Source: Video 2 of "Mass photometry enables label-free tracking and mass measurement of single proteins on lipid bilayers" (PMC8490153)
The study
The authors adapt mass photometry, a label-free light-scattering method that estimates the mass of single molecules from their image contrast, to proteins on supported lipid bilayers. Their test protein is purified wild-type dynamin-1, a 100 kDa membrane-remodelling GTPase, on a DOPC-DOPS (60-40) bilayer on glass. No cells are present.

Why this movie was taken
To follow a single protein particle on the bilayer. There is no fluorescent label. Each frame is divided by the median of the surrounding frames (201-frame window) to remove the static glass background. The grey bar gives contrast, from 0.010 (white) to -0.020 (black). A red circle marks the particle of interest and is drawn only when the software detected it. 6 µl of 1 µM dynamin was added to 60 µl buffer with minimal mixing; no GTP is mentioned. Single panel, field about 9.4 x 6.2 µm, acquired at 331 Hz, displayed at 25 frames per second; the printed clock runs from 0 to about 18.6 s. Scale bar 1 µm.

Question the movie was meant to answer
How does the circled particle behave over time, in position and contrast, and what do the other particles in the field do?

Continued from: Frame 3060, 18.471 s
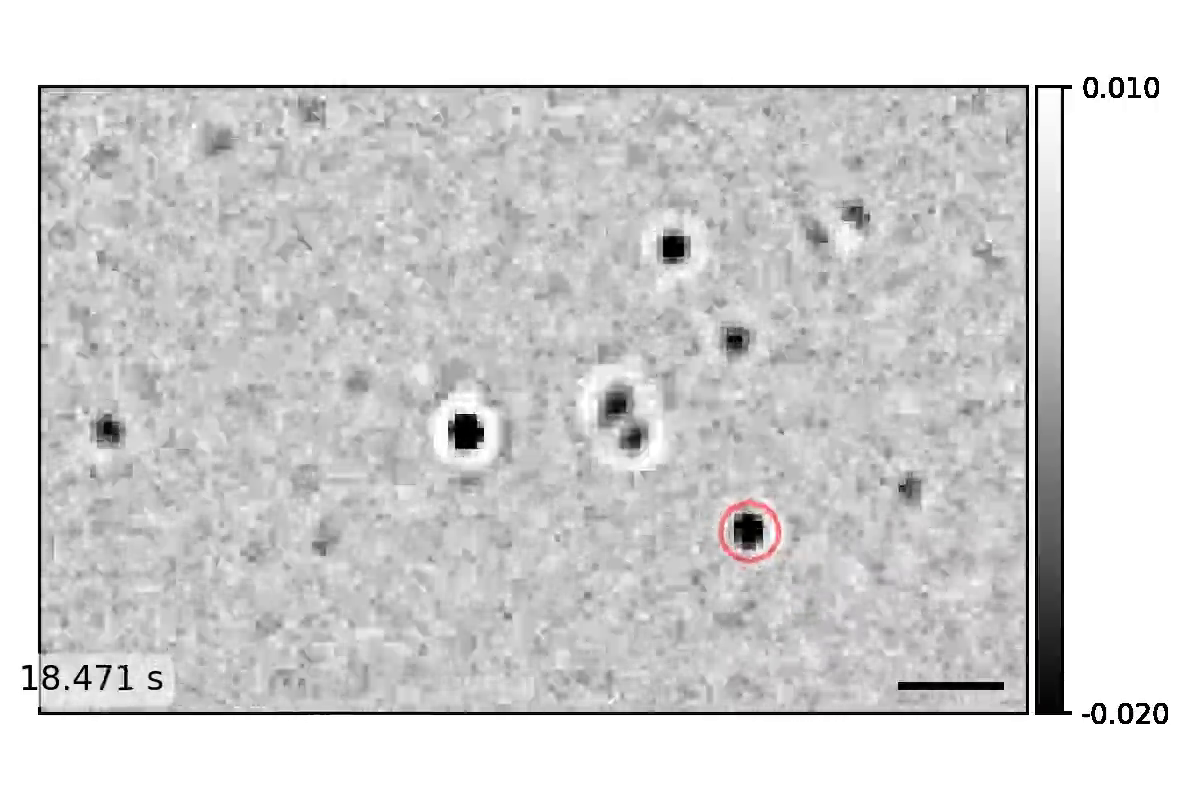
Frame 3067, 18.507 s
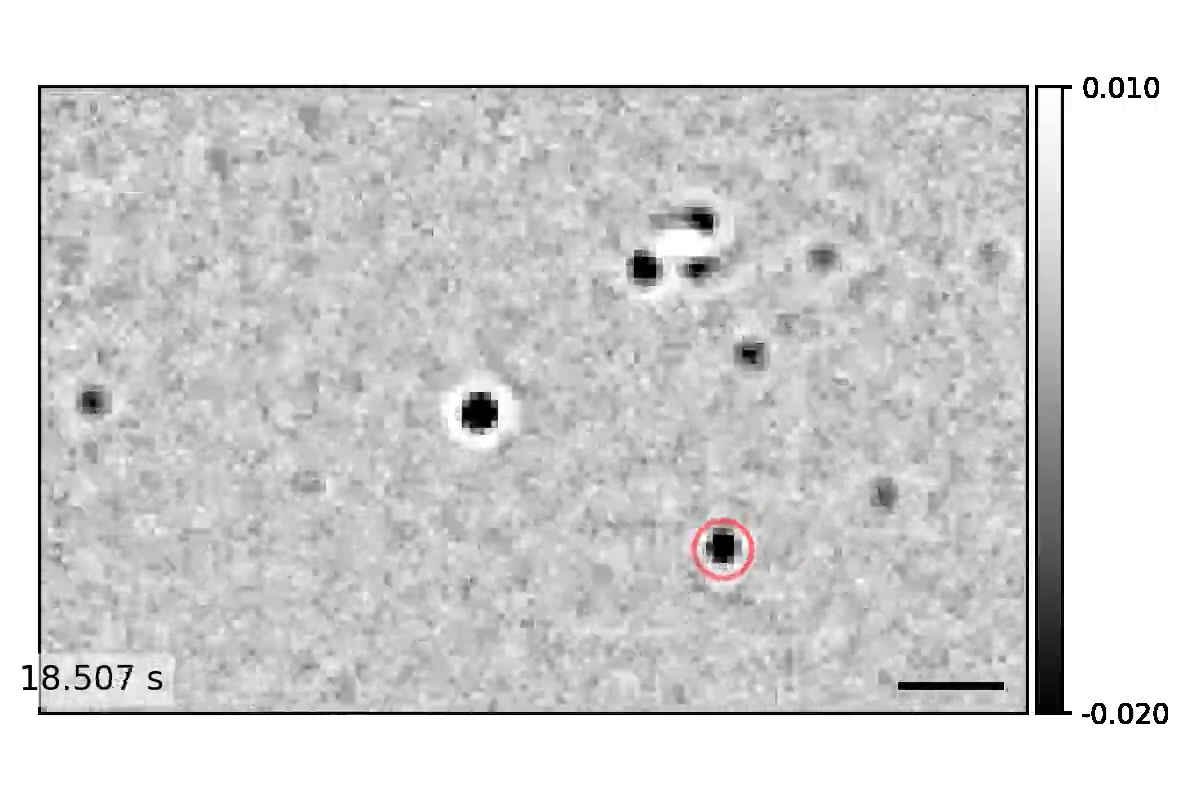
The circled dynamin complex is still diffusing while bound to the bilayer. It moves about 0.3 µm, a longer step than its last two, so those small steps were ordinary thermal variation rather than trapping. Its spot stays saturated dark, with no visible gain or loss of subunits. The heavy left-hand complex and several lighter ones shift a similar 0.2–0.3 µm, again showing no simple link between mass and mobility over one step.

The paired spots in a shared halo vanish from mid-field within 36 ms, so they were probably not two newly bound dynamin complexes. A bright patch with dark flanks appears about 1.8 µm away, next to the upper heavy complex. It is probably another vesicle or aggregate passing in solution. The compact dark spot beside it is probably the upper complex after a 0.3 µm step, though the flanking spots make its identity less certain; splitting or assembly can't be inferred.

At upper right, only one of the two light complexes remains clear; the other may have unbound, moved away or merged with it.

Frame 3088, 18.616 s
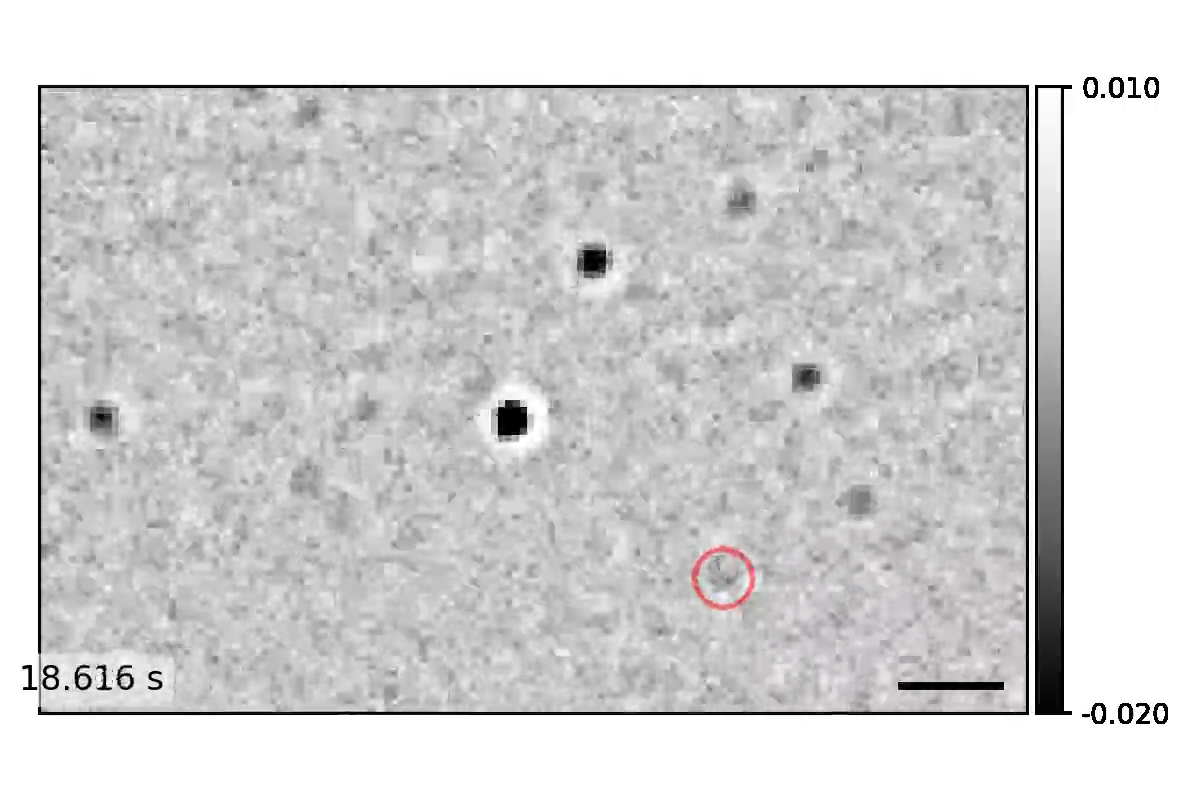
The circled dynamin complex most likely lets go of the bilayer as a whole, ending about 18.6 s of bound diffusion. It stays saturated dark through 18.579 s, in steps of about 0.13 µm, then within 36 ms only a trace near noise level remains inside the circle, about 0.35 µm away. Background subtraction can't explain this, because the complex was moving until then. No new lighter spots surround the site, which argues against break-up into bound fragments. Its PH-domain contacts probably all released within a short time, although loss of most subunits, leaving a small oligomer, is possible. A faint smudge about 0.6 µm away at 18.579 s is too weak to show a partner causing the release.

The two heavy complexes remain, each stepping about 0.3 µm at the end. The upper one stays compact after the bright object jumps away and vanishes, confirming a chance passage. Two light complexes 0.3 µm apart give way to one without clear darkening, so merging is unproven.

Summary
Dynamin-1 binds the flat, DOPS-containing bilayer and diffuses laterally. From other work, PH domains hold it to acidic lipids, and stalk contacts build dimers, tetramers and larger assemblies (PMC6355196). Here, spot darkness reports complex mass, and complexes of very different masses share the membrane from 0 s.

The circled complex, probably a tetramer or larger, wanders irregularly until 18.579 s at about 0.5 µm²/s overall. This is nearly the same at short and long intervals, as expected for free diffusion on a fluid bilayer, with faster motion at first and slower motion late. It stalls within about 0.05 µm from 17.385 to 17.602 s, then moves on. It meets or overlaps lighter complexes near 1.2, 1.4, 10.1, 14.4 and 16.7 s without visible lasting assembly. At 18.616 s only a trace remains, so it probably released as a whole.

Lighter complexes come and go, by diffusion, binding or unbinding, and become more numerous in the last two seconds. Some meet and part, as lower pairs do near 7.5, 12.6 and 18.15 s. A heavy complex left of centre often dwells or moves slowly. Objects with rapidly reversing contrast, seen repeatedly from about 9.3 s, are probably vesicles or aggregates passing in solution.

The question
The movie largely answers this. Position is clear: the circled complex can be followed in 36 ms steps, diffuses while bound, pauses once for about 0.2 s, and ends about 2.8 µm from its start. Contrast is partly answered. The spot is saturated, but its dark core keeps nearly the same area until 18.579 s, apart from a brief dip during the pause. In the paper's later clip from the same recording, a complex splits into two bound halves and the core, at the same contrast limit, shrinks to about half. No such lasting split happens here, while smaller gains or losses stay hidden. The near-disappearance at 18.616 s is clear, but with one final frame, unbinding is favoured over loss of most subunits, not proven. Neighbours diffuse, appear, disappear and overlap. No lasting assembly is demonstrated, and unbinding of neighbours is often inseparable from exit or fast movement.

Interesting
1. The circled complex goes from full darkness to a trace within 36 ms, with no bound fragments nearby, unlike the later clip where both halves stay on the bilayer. Its membrane contacts may fail together while its stalk contacts hold. I am moderately confident. Unsaturated contrast at 331 Hz, across many tracks and varied DOPS or salt, would separate release from stepwise disassembly.

2. Bound complexes stall briefly. The circled one, a lighter one and the left-hand heavy one each hold still for about 0.1–0.2 s around 17.3–17.7 s, while others keep moving. Local defects, contact with the glass or extra lipid contacts could pin them. I am confident of the stalls, not of the cause. Mapping stall sites over many tracks, and on cushioned bilayers, would test it.

3. Mobility does not follow mass simply. The circled complex and light ones both move at about 0.4–0.5 µm²/s, while the left-hand heavy ones move at 0.1–0.2, and another heavy one reached 0.4. Drag may depend on how many lipids are held, as simulated for a PH domain (PMC5249258). Diffusion against calibrated mass, in PH-domain mutants, would test this.

4. Encounters rarely, if ever, produce visible assembly here, though the paper's clip of a dynamin lacking its proline-rich domain shows two complexes joining into one lasting darker spot. Flat membrane, low density or unfavourable orientation may limit stalk contacts. Confidence is low, because small captures by saturated complexes are hidden. Counting encounters and mass steps at several dynamin concentrations, with stalk-interface mutants and curved membranes, would test it.

